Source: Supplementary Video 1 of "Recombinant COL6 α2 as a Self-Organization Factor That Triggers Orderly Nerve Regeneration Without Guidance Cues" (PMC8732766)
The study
The authors culture dorsal root ganglion (DRG) tissue blocks from 3 to 5 day old Sprague-Dawley rats and test how collagen VI (COL6), an extracellular matrix protein, and its separate α chains affect the arrangement of growing axons. They also test one recombinant chain in a rat sciatic nerve defect.

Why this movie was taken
It shows the basic culture on whole COL6, before blocking antibodies or recombinant chains are tested. The dish was precoated with human native COL6 (20 µg/ml solution, 2 µg/cm²). The medium was Neurobasal-A with B27, L-glutamine and 50 ng/ml β-nerve growth factor, at 37°C. The movie is one greyscale panel with no fluorescent marker described; the contrast method is not stated. Cultures in this part of the study were incubated for about 48 h, but the period filmed, frame interval and scale are not given. The first and last frames show no clock, scale bar or labels.

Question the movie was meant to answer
How do DRG axons on a COL6-coated surface grow and arrange themselves over time, and does their thickness, direction or spacing change?

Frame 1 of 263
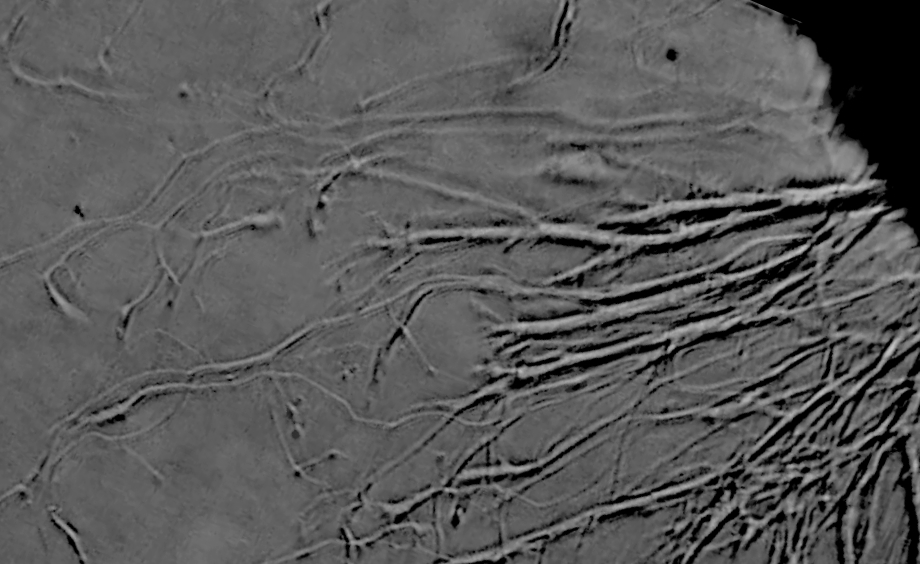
The system is a piece of neonatal rat dorsal root ganglion, the dense mass at one edge, regrowing sensory axons onto a flat coat of collagen VI. Its neurons lost their peripheral and central axons at dissection. NGF in the medium is known to keep the TrkA-bearing, mostly nociceptive neurons alive and growing. At each axon tip, a growth cone pulls on the substrate through adhesion receptors such as integrins while microtubules extend behind it. Axons also stick to each other through molecules such as L1 and NCAM, so their layout reflects a contest between gripping the matrix and gripping neighbours. The movie asks how that contest plays out on whole COL6.

Outgrowth is already well under way. Close to the ganglion, neurites run as thick, roughly parallel cables, too stout to be single axons and so probably fascicles; below them they cross in a denser meshwork. Several cables end in frayed tips partway out, probably where groups of growth cones are advancing. Farther out, thinner neurites curve, branch and join, leaving wide bare substrate between them. Schwann cells and fibroblasts usually migrate out too, and some short, thick profiles could be theirs, but without a marker I cannot tell. One frame cannot show which tips are advancing or whether bundles are merging.

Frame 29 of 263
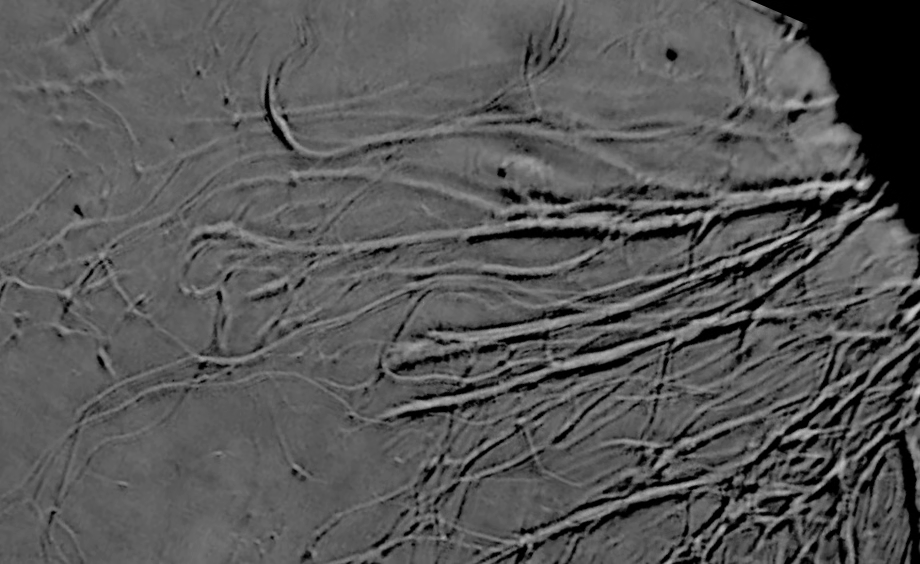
The sensory axons are advancing as groups, which supports the earlier guess that the frayed cable ends are leading growth cones. The uppermost of these cables extends steadily over substrate away from the ganglion, then its end bends and hooks back among thinner neurites. The two cables below it also lengthen, but slow late in the interval as they reach neurites already lying across their path. Growth cones probably exchange some grip on COL6 for grip on these axons, though a local stop or turn on the matrix would look similar. Another bundle, nearer the bare upper side, develops a thick, sharply curved end.

A stout body beside the topmost pair of thick cables slips outward, rounds up and settles against their flank. It is probably a non-neuronal cell, already out of the ganglion.

Near the ganglion, one set of neurites draws into a straighter, better-defined diagonal cable. Axon-axon adhesion could zip them together, but added axons growing along it could do the same. Fine neurites still cross the gaps between cables, so bundling is partial. Without a frame interval I can't give a growth rate.

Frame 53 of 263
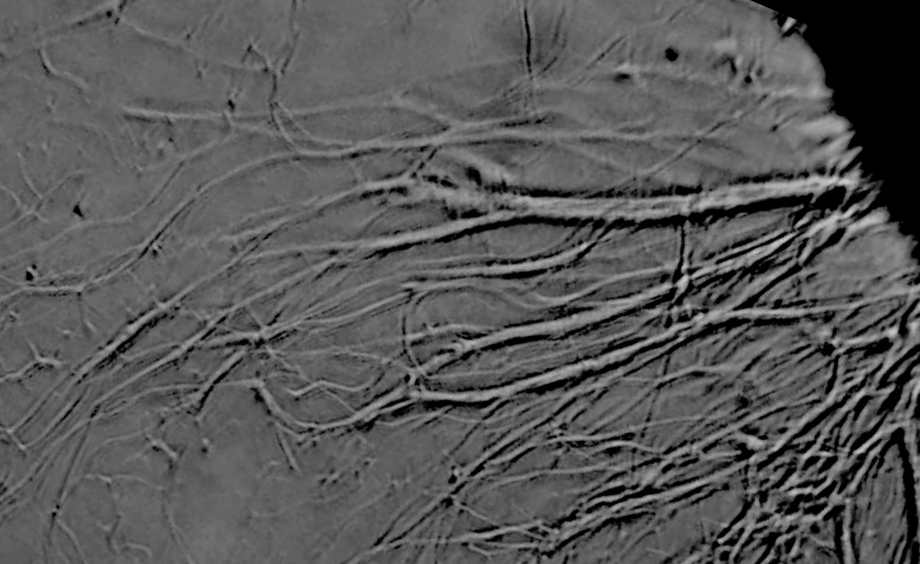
The sensory axons are being gathered into fewer, thicker fascicles while their leading ends keep exploring. Next to the ganglion, two neighbouring cables that ran side by side close most of the gap between them and now share one stout trunk, which forks only well out from the tissue. The gap does not close in one sweep: the cables already touch midway, and the pockets on either side of that contact both shrink, the inner one from the ganglion outward, while the fork ends somewhat farther out. This favours side-to-side zippering over simple addition of new axons. In olfactory axons, adhesion zips shafts together and tension pulls them apart (PMC5478281). The body that settled on these cables remains at the fork, so a cell gathering the axons is an alternative.

Farther out, the hooked cable end straightens and its neurites join a diagonal stream of near-parallel axons, so the hook was a temporary search. The lowest cable pushes on past the neurites where it had slowed, then bends toward the stream; crossing axons delayed it rather than stopping it. The thick curved upper end thins to a fine strand. A short, thick process bridging two cables could be a side branch or a Schwann cell.

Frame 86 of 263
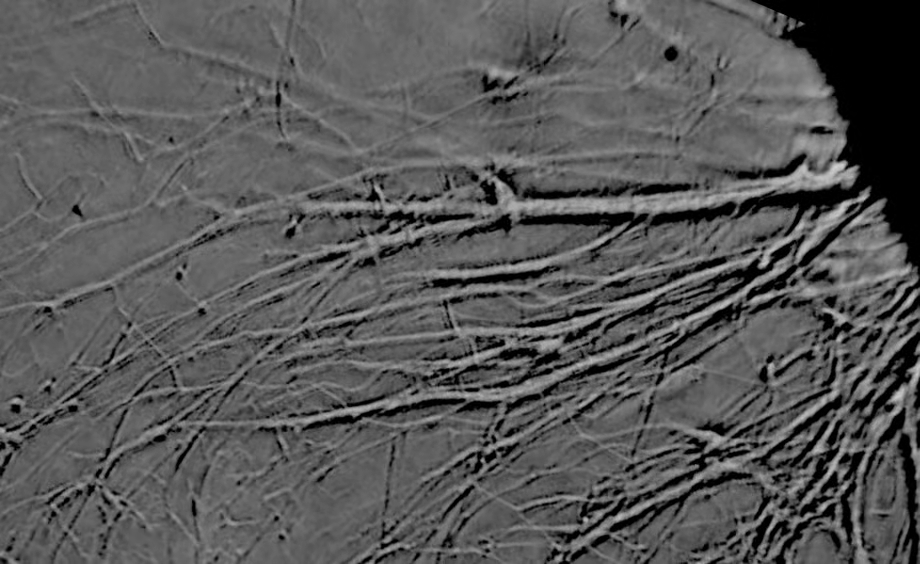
The axon bundles are now consolidating behind their leading ends. At the fork of the stout trunk, the upper branch advances first as a loose, frayed front, probably a cohort of growth cones. It then tightens into a straight cable that meets a curved neurite already reaching into the periphery. That order, spread and then bundle, suggests exploration on COL6 followed by axon-axon adhesion. As the branch loosens, the fork slips a little toward the ganglion, then partly recovers. The body parked there turns into a strap-like process across the trunk, just where the compact bundle ends, so a non-neuronal cell may help hold the axons together.

The lowest cable loses its bend and runs straight into the diagonal stream. Beside the ganglion, a side strand joins the diagonal bundle progressively closer to the tissue, so zippering can also run inward. Below this junction, fewer fine neurites cross the substrate and a clearer gap opens between bundles.

The thick process bridging two cables does not remain a link: it lies down along one of them and slides outward as a swelling. This fits a migrating Schwann cell better than a sliding axon crossing.

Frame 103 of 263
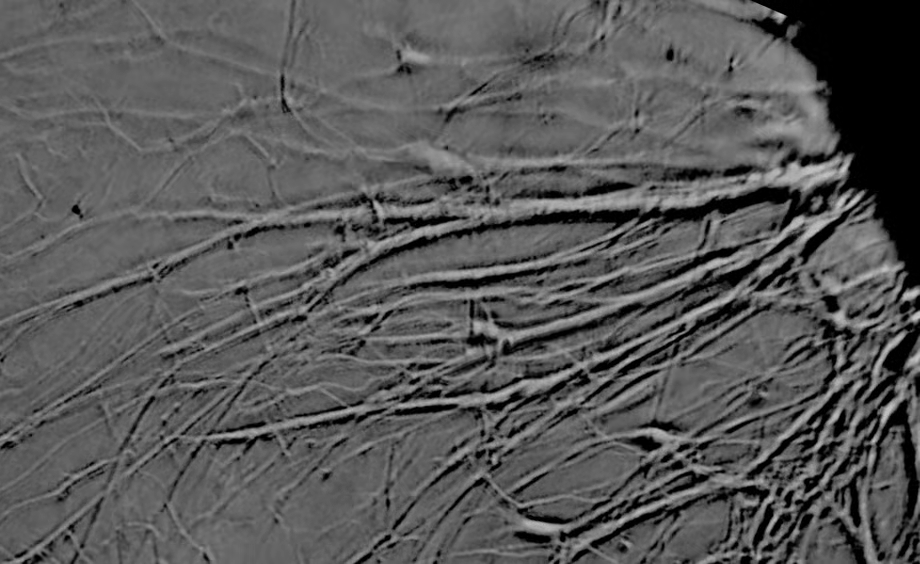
Non-neuronal cells are probably now spreading outward along the axon scaffold. Several compact or spindle-shaped bodies, each continuous with thin processes rather than sitting at a free axon tip, shift away from the ganglion. The one parked at the fork of the stout trunk leaves it for a thin neurite beside it, another travels through the sparse upper neurites, and a slower one follows the lower meshwork. The swelling that had bridged two cables keeps moving outward along the middle one. This strengthens the Schwann cell guess, since Schwann cells are seen to migrate along growing axons in ganglion explants (PMC3241675), though fibroblasts or moving varicosities remain possible.

Bundling has shifted to the trunk's lower branch. Its loose strands draw into one stout, curved cable while the fork stays roughly in place, so axon adhesion can tighten a branch without moving its junction. In the middle of the outgrowth, the cable carrying the former bridging cell is compact up to that body and fanned beyond it. That cell might help gather axons, or simply sit where they diverge. In the far periphery, a star-shaped knot disperses, leaving straighter, near-parallel neurites.

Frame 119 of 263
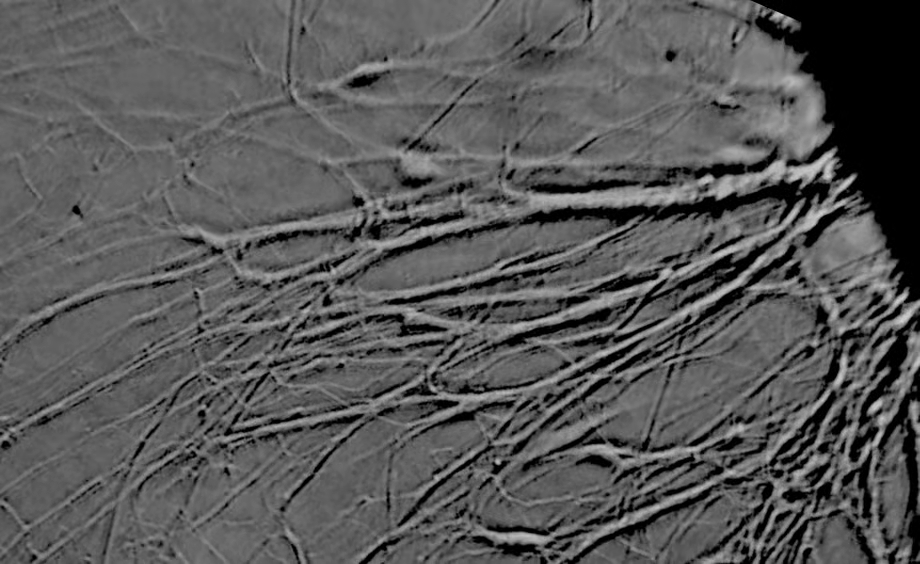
Bundling is now linking separate axon tracts while probable glia remodel along them. Beyond the trunk's stationary fork, strands from the lower branch bend up to meet the upper branch, forming a second junction and enclosing a gap between the branches. Axon-axon adhesion under tension could capture slack strands this way, though a side branch or glial process might make the link. Near the ganglion, the clear area gains a smoother, curved border of gathered neurites, consistent with continued lateral bundling.

The outward-moving bodies behave like cells rather than varicosities. The upper one goes from star-shaped to spindle-shaped as it settles along a neurite, then slows. The lower one rounds up, elongates again and moves outward; a second small body later appears on its ganglion side, so division is possible but unproven. In the middle cable, the compact stretch extends farther out as its associated body moves, which fits, without proving, cell-assisted gathering of axons.

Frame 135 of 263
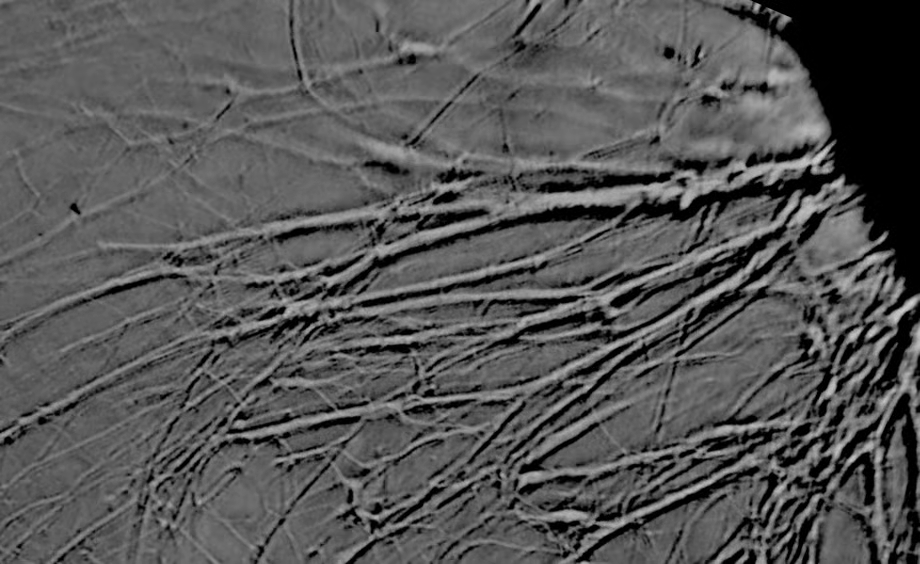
The axon bundles keep merging, but some of their joins prove reversible. In the middle of the outgrowth, two cables now converge into one that feeds the diagonal stream, and the compact stretch lengthens as its associated body moves outward. This again fits glial gathering, although axon zippering alone could do it. Closer to the ganglion, several cables draw together at a new node. The lower looped bundle straightens, as expected if tension removes slack.

Beyond the trunk's fork, the steep link between branches loosens and their meeting point shifts outward, while the upper branch sends a tapered tip past it. Near the ganglion, the smooth border of the clear area breaks up, so that gathering was temporary.

One upper body reverses toward the ganglion while its neighbour elongates outward, which suggests independent cell migration rather than shared drift. A lower body rounds up sharply, then spreads again; mitosis is possible, but I cannot identify two daughters.

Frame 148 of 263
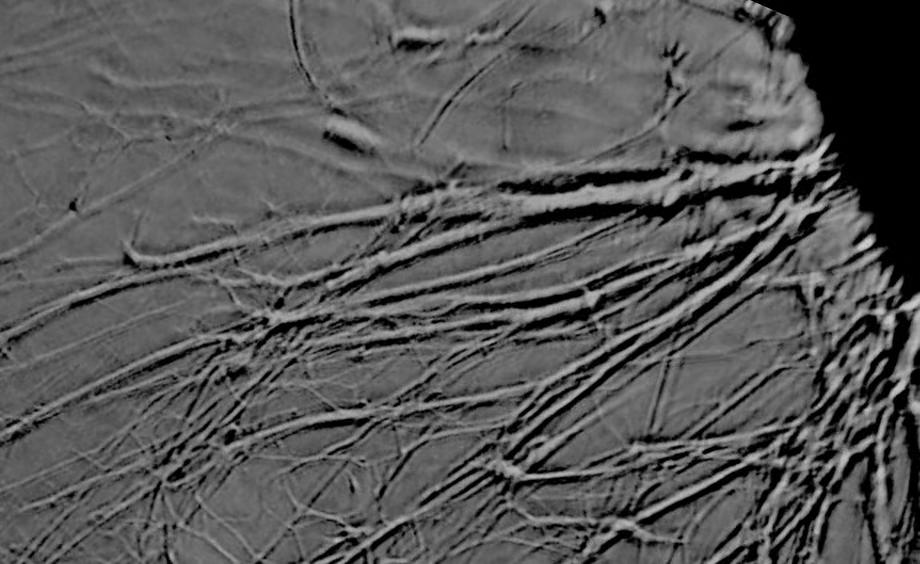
The axons keep consolidating, but the exploratory tip of the upper branch gives ground. After passing the curved neurite it had met, this tip draws back, thickens and hooks sideways, with a fine spur at its end. Probably its growth cone lost grip on COL6 while tension in the bundle pulled it in.

Elsewhere the joins hold or grow. The mid-outgrowth convergence shifts farther from the ganglion, continuing the outward zippering. The lowest cable still stops at a blunt, knotted end on the edge of the diagonal stream, so it has not merged there. A lower bundle meets the long diagonal cable at a more compact node. Beside the ganglion, strands around the clear area pull into a sharp, straight corner, so its border is being regathered after breaking up.

One probable Schwann cell contracts from a trailing spindle into a short, thick rod as it shifts outward to another neurite; its neighbour stretches lengthwise with little net movement. The lower star-shaped body moves onto a bundle beneath it, radiates processes there and then flattens, without clear daughters.

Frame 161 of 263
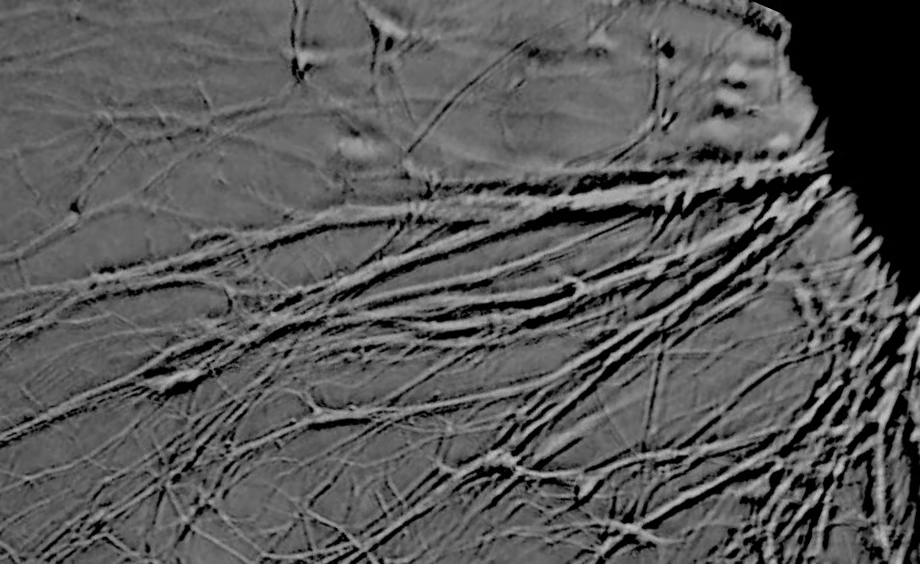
The trunk's upper branch recovers from its retreat and is taken into an existing tract. Its hooked tip straightens first, then the branch lies along the curved neurite, and the two continue outward as a near-parallel bundle. The earlier pull-back was therefore temporary, and contact with other axons probably gave the growth cones a better hold than COL6 alone.

The middle cables become more compact beyond their convergence, where a thick body emerges late and shifts outward. It is probably a Schwann cell, though a moving knot of axons is possible. The lowest cable acquires a Y-shaped kink, as if a side strand were pulling on it. Near the ganglion, the sharp corner rounds and then frays, while short oblique strands appear along the trunk's flank, so bundling at the base remains labile.

Among the upper cells, the elongated one rounds into a triangle and extends a process across its former axis, probably repolarizing. The rod-shaped cell fades, either by flattening or leaving focus.

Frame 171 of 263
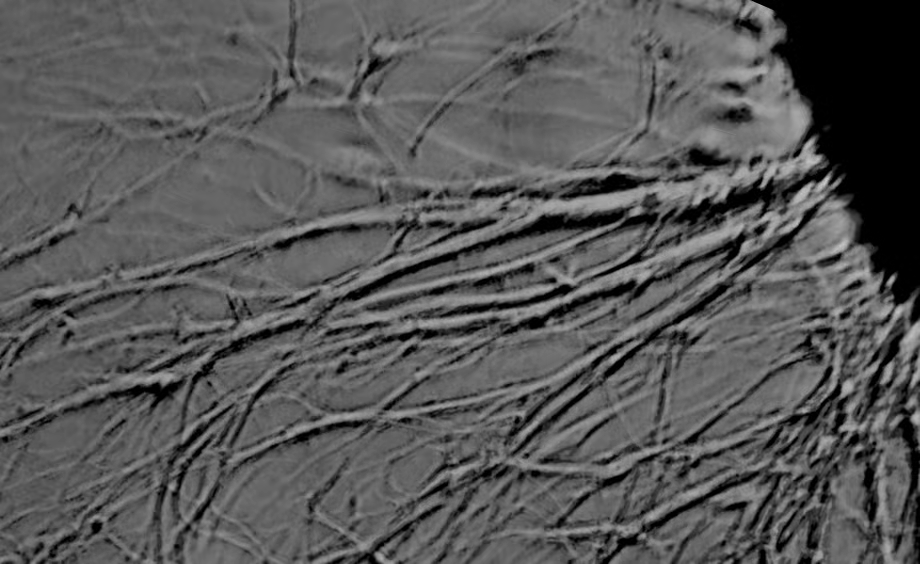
The trunk's lower branch keeps swinging toward the middle cables and narrows the bare substrate between them, so separate tracts are still being drawn together. Their meeting point now shifts toward the ganglion, which means zippering here runs inward. The side pull on the lowest cable eases: its Y-shaped kink flattens into a low arch, though the thin side strand stays attached.

Beyond that cable, neurites that crossed as a fine mesh look gathered, in the last step, into a few thick, steep fascicles. The whole field loses focus at that same step, which thickens every profile, so only the change in course, from crossed to near-parallel, is safe to read.

Joins also give way. The compact node on the lower diagonal cable gradually loosens into near-parallel strands. The thick body on the middle cable thins and aligns with the bundle, shifting slightly outward, as a probable Schwann cell would when spreading along axons. Among the upper cells, a strand now links the two bodies, and a neurite beyond them becomes a more continuous tract.

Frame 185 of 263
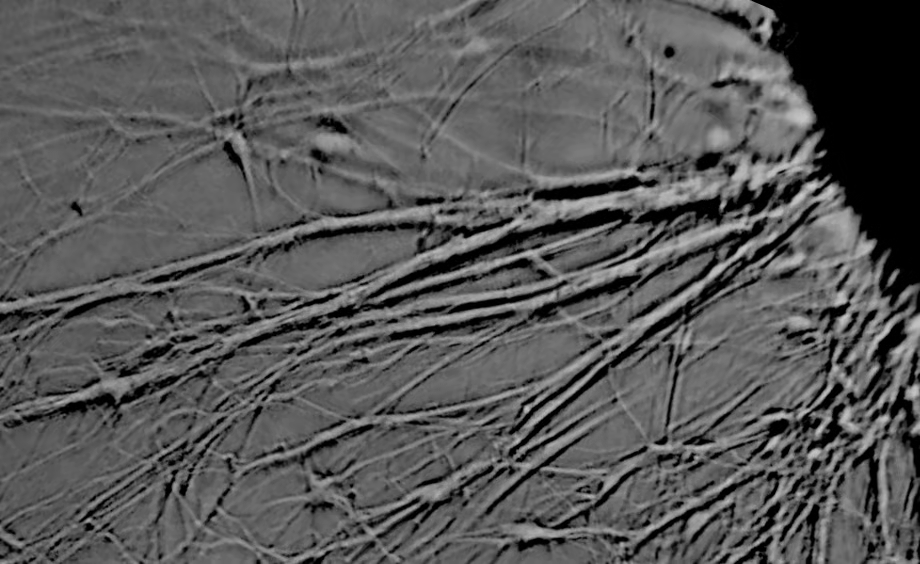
The trunk's lower branch closes on the middle cables: their junction moves farther toward the ganglion, and only a narrow slit separates them well inside the old meeting point. Adhesion between the two tracts probably drives this inward zippering.

The steep neurites beyond the lowest cable go the other way. As focus returns they still run as a few curved strands, then spread into a band of finer, near-parallel diagonal neurites, and the cable that fed them has a frayed end. Their gathering was loose and brief, and its thickness partly optical.

Nearer the ganglion, the diagonal tract keeps two straight, parallel cables with a narrow gap, so alignment does not require complete fusion. The upper branch's outer part also straightens.

The probable Schwann cell on the middle cable continues outward along it. Of the two linked upper cells, one moves outward and extends a process toward the upper branch, while the other leaves along a different neurite. Between them and the trunk, another body becomes compact, perhaps rounding for division or detachment. Among the lower neurites, a thick spindle leaves a bundle and becomes star-shaped, reaching the lowest cable.

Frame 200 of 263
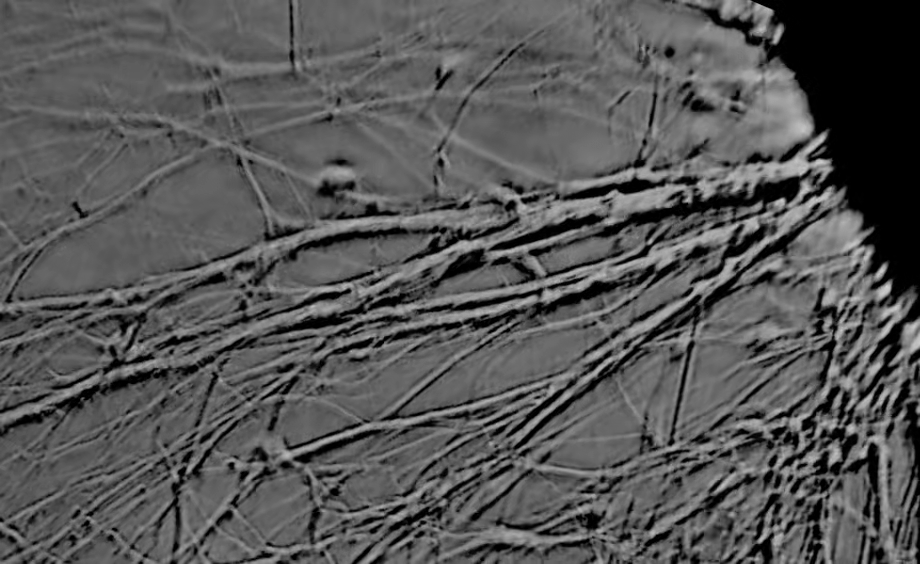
The trunk's lower branch now fuses with the topmost middle cable, and the meeting point advances well inward to a small wedge-shaped gap; two tracts have become one farther out. Meanwhile the probable Schwann cells redistribute. The upper cell that had reached toward the trunk's upper branch stretches into a spindle and slides down that process onto the branch. The crossing it leaves becomes a clean meeting of thin neurites, and a taut strand with a triangular foot remains. Its compact neighbour drifts the same way without dividing, which weakens the idea that it was rounding for mitosis.

The star-shaped lower body moves outward to the frayed end of the lower cable and spreads radiating processes there, perhaps anchoring loose axons. The middle cable's thick body disappears, while a small branched body appears just beside it; the cell may have stepped off. Below the diagonal tract, a steep process swells briefly into a knot, then slims again, as a cell contracting and re-extending could do.

The two parallel diagonal cables partly close their gap near the ganglion. Bundles turn abruptly rougher midway as the recording jumps, so I do not read their texture as biology.

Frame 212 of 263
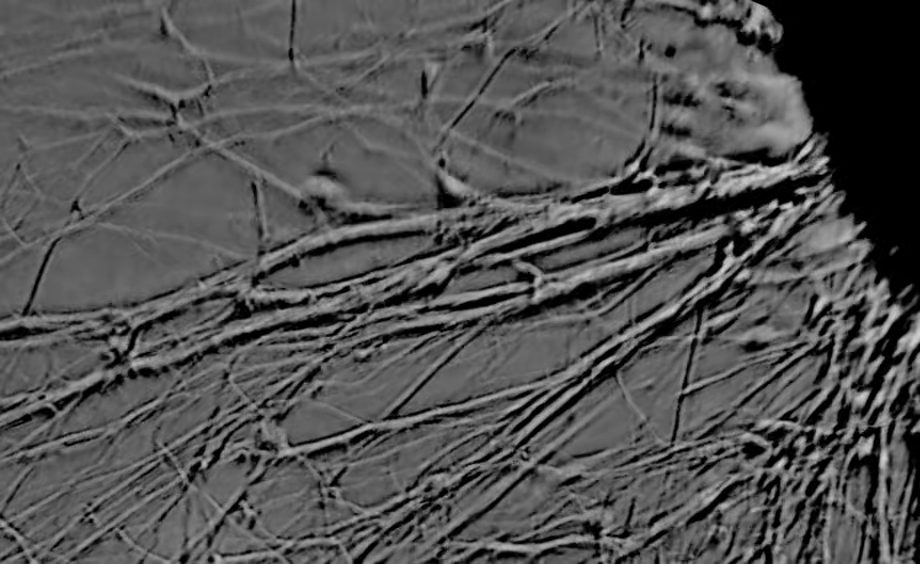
Tension seems to be drawing the outer tracts together while side neurites are pulled into short struts. The outer part of the trunk's upper branch shifts toward the middle cables and meets them at a compact node, narrowing the gap. The curved peripheral neurite beside it becomes a steep, taut strand ending on the branch. The earlier strand with the triangular foot loses its reach to the upper crossing and stands short and upright, as if its far attachment had released. Nearer the ganglion, two other side strands acquire broader feet on the trunk, perhaps through partial zippering; glial processes could look similar.

A star-shaped body develops at the upper crossing, probably a Schwann cell spreading there, while the compact body by the branch settles slightly closer to it without visible division.

At the base, a short cross-link joins the middle and diagonal cables, yet the trunk's upper edge separates into finer strands. Axon-axon adhesion therefore still rearranges locally, even where bundles are oldest.

